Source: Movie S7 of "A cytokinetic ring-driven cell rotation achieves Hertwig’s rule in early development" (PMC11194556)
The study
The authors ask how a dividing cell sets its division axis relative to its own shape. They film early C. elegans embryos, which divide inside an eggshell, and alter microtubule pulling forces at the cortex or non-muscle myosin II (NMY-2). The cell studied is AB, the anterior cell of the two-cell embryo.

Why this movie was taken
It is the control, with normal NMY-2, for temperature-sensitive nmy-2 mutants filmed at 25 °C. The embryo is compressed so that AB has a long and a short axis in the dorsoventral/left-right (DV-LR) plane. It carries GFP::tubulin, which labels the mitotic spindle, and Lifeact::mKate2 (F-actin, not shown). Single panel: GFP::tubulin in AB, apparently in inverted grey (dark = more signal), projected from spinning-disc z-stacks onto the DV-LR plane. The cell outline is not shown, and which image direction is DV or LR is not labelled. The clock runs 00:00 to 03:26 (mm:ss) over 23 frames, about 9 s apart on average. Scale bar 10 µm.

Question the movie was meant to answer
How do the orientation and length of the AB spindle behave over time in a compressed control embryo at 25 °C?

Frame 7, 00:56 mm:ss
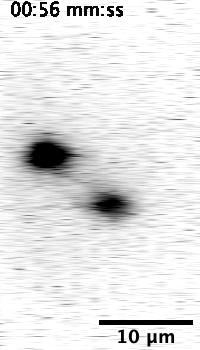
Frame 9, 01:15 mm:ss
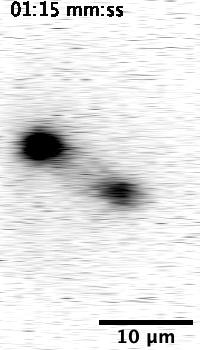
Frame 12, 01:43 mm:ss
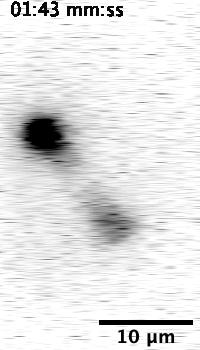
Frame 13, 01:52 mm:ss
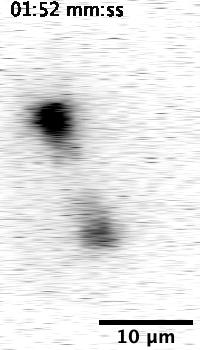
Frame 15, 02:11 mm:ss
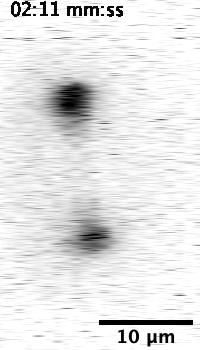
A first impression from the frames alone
The poles stop separating along the squeezed direction at about 8 µm, and the lasting turn then follows as that separation collapses. Seen by eye from pole centroids: horizontal separation rises from about 5.5 µm at 00:28 to about 8.2 µm at 01:15, then stays within about 0.2 µm until 01:34, while separation along the final axis grows from about 5 to about 8 µm. After 01:34 the horizontal separation falls to below 1 µm by 02:21, with the steepest drop between 01:43 and 01:52, while total pole spacing keeps growing almost linearly. The notes treat turning and elongation as one joint event. Split this way, AB appears to elongate first along its starting tilt until it reaches a limit, and only then to turn. Inference: the poles may meet a limit of the short axis (cortex, eggshell or short astral microtubules) so that further elongation is diverted. Alternatively, the contractile ring may begin to squeeze the cell at this time and turn the whole cell. Both would make the long-axis choice depend on a confinement threshold in anaphase rather than on early centrosome placement.

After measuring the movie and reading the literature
Spindle's brief stall before turning, limit unproven
In one squeezed worm embryo the two spindle poles stop separating across the narrow direction for about 19 seconds before the spindle swings to the long axis; a steadily lengthening spindle that begins to turn can give the same curve, and the paper already explains the turn by the contractile ring, but whether the poles met a limit in this embryo could not be tested.

Three tests that would decide the matter could not be made: the gap between pole and cortex in S7, ring onset in S7, and plateau size against cell thickness. S7 shows neither cortex nor F-actin.

What is seen in this one embryo matches the reader's numbers. Separation along the squeezed axis climbs from 5.3 µm to 8.2 at 01:15, stays at 8.1-8.3 until 01:34 and falls to 0.7 by 02:21. Total length keeps a steady pace of 0.084 µm/s. The order 'first elongates, then turns' is not established: the angle reads 30, 40 and 42 degrees in the three plateau frames, but earlier wobble reaches about 42, so turning is clear only at 01:43.

A limit is not needed. Lengthening plus turning without any limit peaks at 8.26 µm at 01:34. This does not exclude a limit, which was not modelled. A rise to a maximum and a fall occur in 3 of 5 other movies; a top of three or more frames is found in 2 of 4 embryos including S7.

Evidence on contact is thin. In S2, the one embryo with visible cortex, poles are at least about 7.5 µm from the left and right cortex at the maximum. One opto-lin-5 spindle lies across the cell for about 100 s before turning, and one double-mutant spindle never turns. On the other side, S7's upper pole may be only about 3 µm from the near cortex, by a rough reading.

The paper explains the turn by cytokinetic-ring tension rotating the whole cell. Some of my measurements sit awkwardly with the ring as the only cause of the plateau. In S2 the angle rises from about 29 to 47 degrees before my coarse actin ratio rises. S8, with weakened myosin, still turns about 50 degrees. Opto-lin-5 separation shrinks before its swing. I therefore put the lengthening-plus-ring account at 70%, a confinement trigger at 12% and a helping role for confinement at 15%.

The plotted form is already in print. The polar plots' horizontal coordinate is short-axis separation, and misaligned traces run outward or upward before curving (Fig 2E, checks, by eye). Limited space is stated only for the double mutant. The no-room idea for AB was set out earlier for a different rotation (PMC7394549). What is left is a name for a short stall and an untested question about nmy-2(ts).

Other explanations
(a) Contact or confinement triggers the turn in controls, about 12%. For: S7's near pole may be about 3 µm from the cortex (rough); flat top in 2 of 4 embryos; SI Fig S4C says double-mutant spindles do not elongate because of limited space. Against: S2 gaps of about 7.5 µm or more (1 of 1 measurable); long residence across the cell without turning in 1 opto-lin-5 embryo; no turn in 1 double mutant. Different maxima (6.6-12.2 µm) do not refute it, because cell thickness was not compared.
(b) Confinement helps divert elongation, chiefly when myosin is weak, about 15%. For: S8 dx stops near 12.2 µm and falls slowly to about 8-9 while length grows 8.4 to 23 µm and angle goes from about 20 to 70 degrees; Fig 2F traces rise almost vertically (by eye). Against: the allele may be partly active (authors' note); the double mutant does not turn, although its pulling forces are also raised; 1 movie, no gap measured.
(c) Fixed reach of short astral microtubules, about 3%: spindles in S4 and S8 exceed S7's value by 1-4 µm. Microtubule length not measured.
(d) Tracking or saturation artefact: not supported (dx spread 0.10 µm or less); the three-frame flatness itself is within the fit residual of 0.34 µm.

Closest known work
PMC11194556 (source, opened): same rotation, same coordinates plotted, ring-tension explanation. Left over: naming the brief stall in short-axis separation, which is a re-description of plotted data.
PMC7394549 (opened; nearest for the confinement idea): for AB, proposes (citing Hennig 1992) that the spindle elongates and then skews 'because there is not enough space given the physical constraints imposed by the eggshell', and finds that skew rate changes with chiral flow without a change in elongation rate. Differs: AP-DV skew, later than the DV-LR turn.
PMC11165716 (opened): Drosophila epithelium, spindles longer than the short axis are sterically hindered towards the long axis; metaphase, tissue.
PMC6803361 (opened): compressed C. elegans embryos show load-scaled rotational cortical flow in cytokinesis; no pole separation analysis in the passages read.
PMC6959978 (opened): telophase correction in mouse epidermis, depends on contact and adhesion.

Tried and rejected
S7 and S8 outlines from faint GFP: the deep side fades, so no thickness; only a rough near-side gap of about 3 µm in S7. The first tracker lost S7 frame 12; the general tracker failed on S9 and the panel-specific one jumps in the last frames, which were judged by eye. S2 logistic fit ran to an unphysical end angle and is not used. S2 left cortex is clipped by the panel, so left gaps are minima; S2 frames 7-8 had an inconsistent right-cortex pick and are not used. S2 actin ratio is a coarse mid/ends profile of a projection, not the paper's ring measure. No model with a distance limit was fitted, and plateau against cell thickness was not tested.

